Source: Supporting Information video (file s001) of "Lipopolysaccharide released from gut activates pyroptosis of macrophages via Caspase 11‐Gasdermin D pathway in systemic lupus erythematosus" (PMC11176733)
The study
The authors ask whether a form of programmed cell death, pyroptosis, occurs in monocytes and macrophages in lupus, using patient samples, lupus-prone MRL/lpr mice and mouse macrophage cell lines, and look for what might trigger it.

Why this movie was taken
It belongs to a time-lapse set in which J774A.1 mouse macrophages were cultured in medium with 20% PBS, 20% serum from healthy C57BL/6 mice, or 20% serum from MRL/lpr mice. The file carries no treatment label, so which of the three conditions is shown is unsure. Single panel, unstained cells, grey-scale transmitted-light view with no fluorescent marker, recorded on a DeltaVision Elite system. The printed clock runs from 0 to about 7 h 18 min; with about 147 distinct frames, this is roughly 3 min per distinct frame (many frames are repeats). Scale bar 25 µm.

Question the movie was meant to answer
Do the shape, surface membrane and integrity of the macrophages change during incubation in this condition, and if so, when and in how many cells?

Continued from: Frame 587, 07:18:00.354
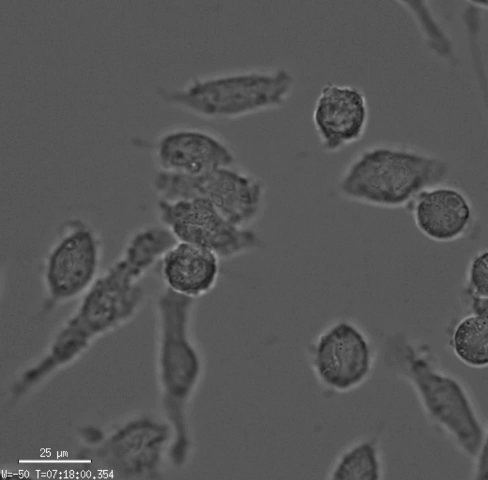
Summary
J774A.1 macrophages use actin assembly to push out membrane folds, while actomyosin contraction and adhesion turnover probably pull them back. Most cells began as ruffled spindles, quieted together at about 3–9 min, then resumed ruffling unevenly, the first at 24–36 min and most vigorously by 111–141 min. Folds formed and collapsed within minutes and often switched ends or sides. Many sequences ran from ruffle to ring to bright vesicle, in at least five cells (for example the leftmost spindle at 123–132 min and the tall cell at 147–177 min, its vesicle narrowing from nearly 3 to about 2 µm). This fits the constitutive macropinocytosis of macrophages (PMC4823870), although sealing was unresolved.

Slower remodelling ran beneath this cycling, in opposite directions. Four complete cells rounded one after another: the compact cell by about 3 h, the tall cell (roughly 50–57 to 23 µm long, oval by 3 h and more compact later), the upper right cell (spindle to tailed sphere by about 5 h 45 min), and the lens-shaped cluster cell (28 µm at 5 h 21 min to about 17 µm by 6 h 45 min). The upper touching cell at the right edge also rounded by about 3 h 15 min. Meanwhile the thick oval cell near the top of the cluster flattened by about 4 h, the slanted cluster spindle broadened its tail into an arm around 3 h, and the vertical spindle lengthened its tail by about 9 µm. I saw no complete cell balloon or lyse.

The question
Largely answered for gross change. Shape changed: of about twelve complete cells, four initially elongated ones became compact or round, at staggered times between about 2 h and 6 h 45 min, while others stayed elongated or spread. The surface changed in most complete cells through reversible ruffles, spikes and lobes; the most persistent lobes (about 306–351 min) were largely withdrawn by 354–360. Gross integrity held in all complete cells, which kept granular contents and bounded outlines.

The paper's other two movies help. In the third (s003), about seven cells of some twenty turn into still, pale, flattened remnants with a sharply outlined nucleus, several with thin balloons; the first appears by 1 h 30 min. Lysis is therefore recognisable in this kind of image, and its absence here, as in the second movie (s002), is informative. Some s003 cells round before they lyse, so rounding alone is not proof of health, but the rounded cells here keep ruffling, whereas movement and ruffling stop when gasdermin D pores open (PMC5682879). Small or repaired pores cannot be excluded without a permeability dye. The cut-off granular body at the upper edge remains unresolved. None of the files carries a treatment label; if lupus serum is the lytic condition, this is probably one of the other two, but that is inference.

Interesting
1. Neighbouring macrophages diverge: some round up while others flatten or lengthen. Rounding could reflect lost adhesion, raised contractility, mitotic entry or early stress. The shape changes are clear; their cause is unknown. Image an adhesion marker, myosin activity, DNA and a permeability dye for longer, in all three media, to ask whether rounding predicts lysis.

2. Ruffling sites switch and often yield vesicles, suggesting that competing Rac/PI3-kinase domains drive fluid uptake. I am confident of the switching and fairly confident of macropinocytosis. Elsewhere, blocking PI3-kinase leaves ruffles but prevents sealing (PMC8355319), so fluorescent dextran with and without PI3-kinase inhibition would show which rings are true macropinosomes.

3. Most cells withdraw their ruffles together at 3–9 min, then recover individually. In the second movie the cells already have mostly smooth edges at clock zero and ruffle again by about 24 min, so a brief quiet period is not unique to this field and may come from handling such as medium addition or cooling rather than from one serum. The near-synchrony is fairly secure, though focus may exaggerate it; the cue is a guess. Image before addition, vary temperature and light separately, and follow an actin reporter in focus-stabilised z-stacks.

